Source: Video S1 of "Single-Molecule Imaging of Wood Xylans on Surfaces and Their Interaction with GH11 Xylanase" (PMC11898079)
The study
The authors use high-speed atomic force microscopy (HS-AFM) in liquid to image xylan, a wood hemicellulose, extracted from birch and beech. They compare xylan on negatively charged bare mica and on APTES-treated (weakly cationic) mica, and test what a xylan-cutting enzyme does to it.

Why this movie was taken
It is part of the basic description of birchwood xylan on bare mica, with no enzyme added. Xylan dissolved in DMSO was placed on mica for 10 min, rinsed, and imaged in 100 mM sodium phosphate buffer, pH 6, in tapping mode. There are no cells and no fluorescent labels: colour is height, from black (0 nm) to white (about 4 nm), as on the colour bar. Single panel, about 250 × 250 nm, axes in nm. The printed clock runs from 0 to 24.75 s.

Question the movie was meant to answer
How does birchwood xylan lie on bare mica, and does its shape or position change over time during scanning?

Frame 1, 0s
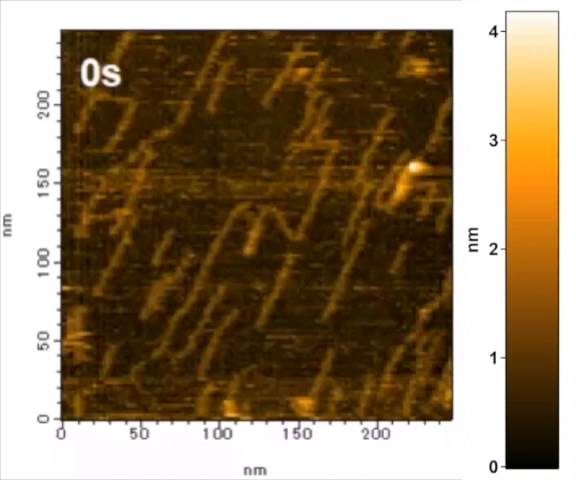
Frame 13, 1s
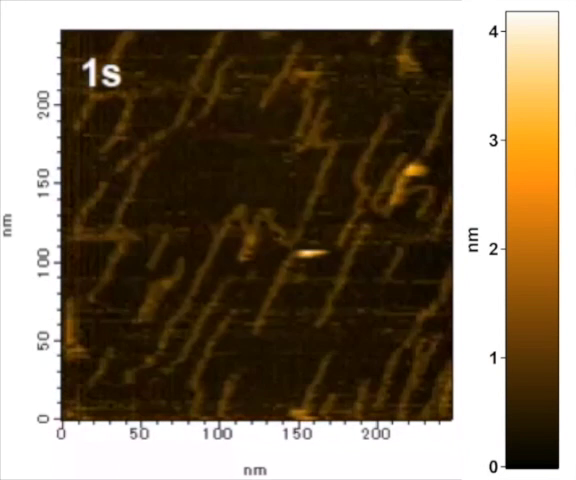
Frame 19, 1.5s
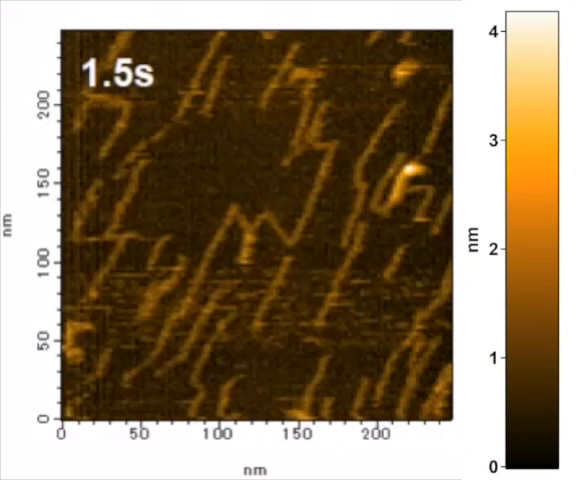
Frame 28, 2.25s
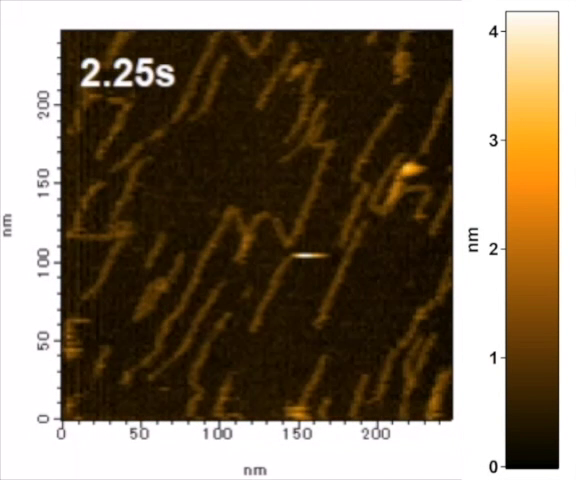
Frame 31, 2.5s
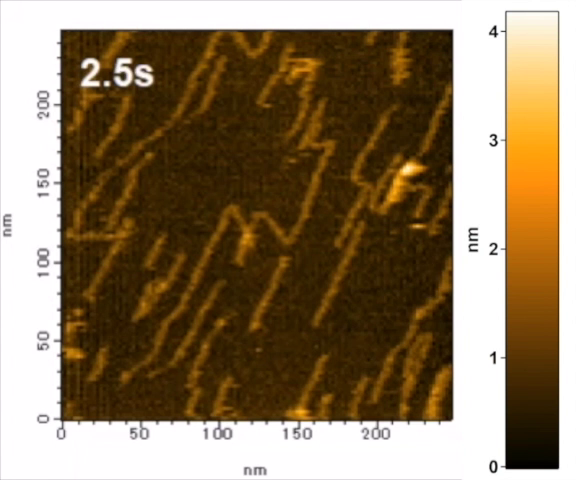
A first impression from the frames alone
All three lattice-like directions may be used, but only one carries long strands. Frames: almost every long xylan strand is steep. Short segments also lie nearly level (left-edge cross-link, upper-left hook, cap joining the zigzag's long limb, linked strands at the left from 18.75 s) or along the mirror-image slope (zigzag descending limbs, Y-junction limb at 19 to 22 s). These sets are roughly 60° apart. Inference: the surface offers three directions with very unequal binding, and minority directions serve mainly as short connectors. This refines the notes, which suggest rinsing may have picked one direction. Established knowledge: muscovite is only pseudo-hexagonal, and some adsorbed biopolymers align on it in one direction. Caution: level segments lie along the fast scan axis, although several persist over many scans.

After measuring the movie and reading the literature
Xylan strands share one direction, with rare 60° turns
Wood xylan strands on mica lie mostly along one direction in each of four recordings, and in one of those recordings a dozen hand-picked short pieces turn off it by about 60 degrees, which fits guidance by the mica crystal but was not tested against the crystal and did not clearly repeat.

The tests that would decide this, imaging the mica lattice at the same spot and rotating the scan, are not in the data; the repeat test I could run did not clearly find the ±60° sets in any of three other bare-mica movies.

What is seen: birch xylan on bare mica forms thin, strikingly parallel strands. After registering about 100 scans through four stage moves and taking a median, 81% of traced length in S1 lies within 20° of an axis at 65° to the fast scan. A single axis appears in 4 of 4 bare-mica movies, at 65°, 19°, 65° and 141° (S5 has only 194 nm of strand), and by eye in the paper's stills. Scanning therefore does not set it.

The first reader's minority segments are real strands. In S1, eight selected level pieces average 2° and four selected mirror pieces average 123°, near the 5° and 125° expected for 60° turns. These are about ten structures, chosen after viewing, and a few angles are weak: the V limb was judged by eye, with block readings from 66° to 142°. The sets carry about 4% and 1.6% of the length. The cap kept 0-10° over 58 scans.

What goes against a three-direction reading: bends of 20-45° on one side carry 8.9% of the length, more than both connector sets; other kinks lie at 116° and 130-140°. The level direction predicted by 60° symmetry cannot be separated from the scan axis in S1, so only four mirror limbs in three structures are independent of it. S4 shares the axis without clear connectors. In supplementary still S3c the main connector is roughly 74° off its axis. Scanner skew is unknown.

What is untested: that the axis is a mica lattice direction, that three directions bind unequally, and that rinsing played no part. Back-and-forth turns in one chain make pure flow less likely, by inference. I give a surface-set axis with lattice-like turns about 40%, rinse alignment about 30%, and simple bridging between parallel stretches about 25%.

The source paper shows this field in Fig. 1a and Fig. S3a, but I found no discussion or plot of direction or turn angle in what I read. The nearest paper opened, PMC11476711, shows amyloid fibrils on three mica-lattice directions with the lattice imaged. What is left here is a possible, unproven polysaccharide case of that known kind.

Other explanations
1. Rinse alignment plus ordinary kinks (about 30%). For: the capillary rinse with a tissue is directional, and its angle to the scan can vary between samples. Against: sharp turns that double back in one chain; AP-mica rods, rinsed in the same way, show no common axis by eye, though they are compact assemblies and a weak control.
2. Dominant lattice axis, with connectors bridging offset parallel trains at any convenient angle (about 25%). For: S3c connector about 74°, the 20-45° shoulder, few connectors in S4 and S5. Against: narrow clusters in S1 (SD 4-7°, selected list).
3. Level segments created or straightened by the fast-scan axis (about 5% as whole cause; a bias on their angles is quite possible). For: 8 of 8 lie within about 12° of 0°. Against: several persist over many scans. It cannot explain the 4 mirror limbs. In S1 the lattice prediction (about 5°) cannot be told from the scan axis (0°).
4. Streak or averaging artefact: rejected by the median mosaic.

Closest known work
PMC11476711 (passages read) is the nearest paper opened: amyloid-beta 25-35 fibrils grow on mica along three lattice-matched directions, checked against atomic-resolution AFM of the mica. Same: lattice-like directions on mica in AFM. Different: growing peptide fibrils in a trigonal network, with the lattice actually imaged. Left as new: only the suggestion that single pre-formed xylan chains use one direction mainly and the other two as short connectors, without a lattice image.
Abstracts in search results only: PMC6941415 (terbium polymer chains on muscovite, three directions 60° apart); PMC7029641 (cyanide chains on hexagonal 2D crystals); PMC2117347 (peptide fibres at 60/120° on graphite, random on mica); PMC4879867 (xanthan on mica, no lattice direction in the abstract shown).
One-direction collagen alignment on muscovite is recalled, not found by the search, so it is a lead only. Search covered open-access titles and abstracts only.

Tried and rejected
First mosaic used frame-to-frame shifts and stuck to fixed column stripes; replaced by stripe removal and running-template registration. Skeleton PCA angles lost short segments at kinks; replaced by oriented line filtering. Failed or unstable: top V (locked to a neighbour), third-position cap (46°), top M (62-134°); V blocks (66-142°), kink at right (90-160°), point (200,263). The a check cluster test is not relied on; a check uses a cleaner but selected list. S2, S4 and S5 mosaics had occasional near-zero registration scores. Angles in stills S3a-f are by eye.

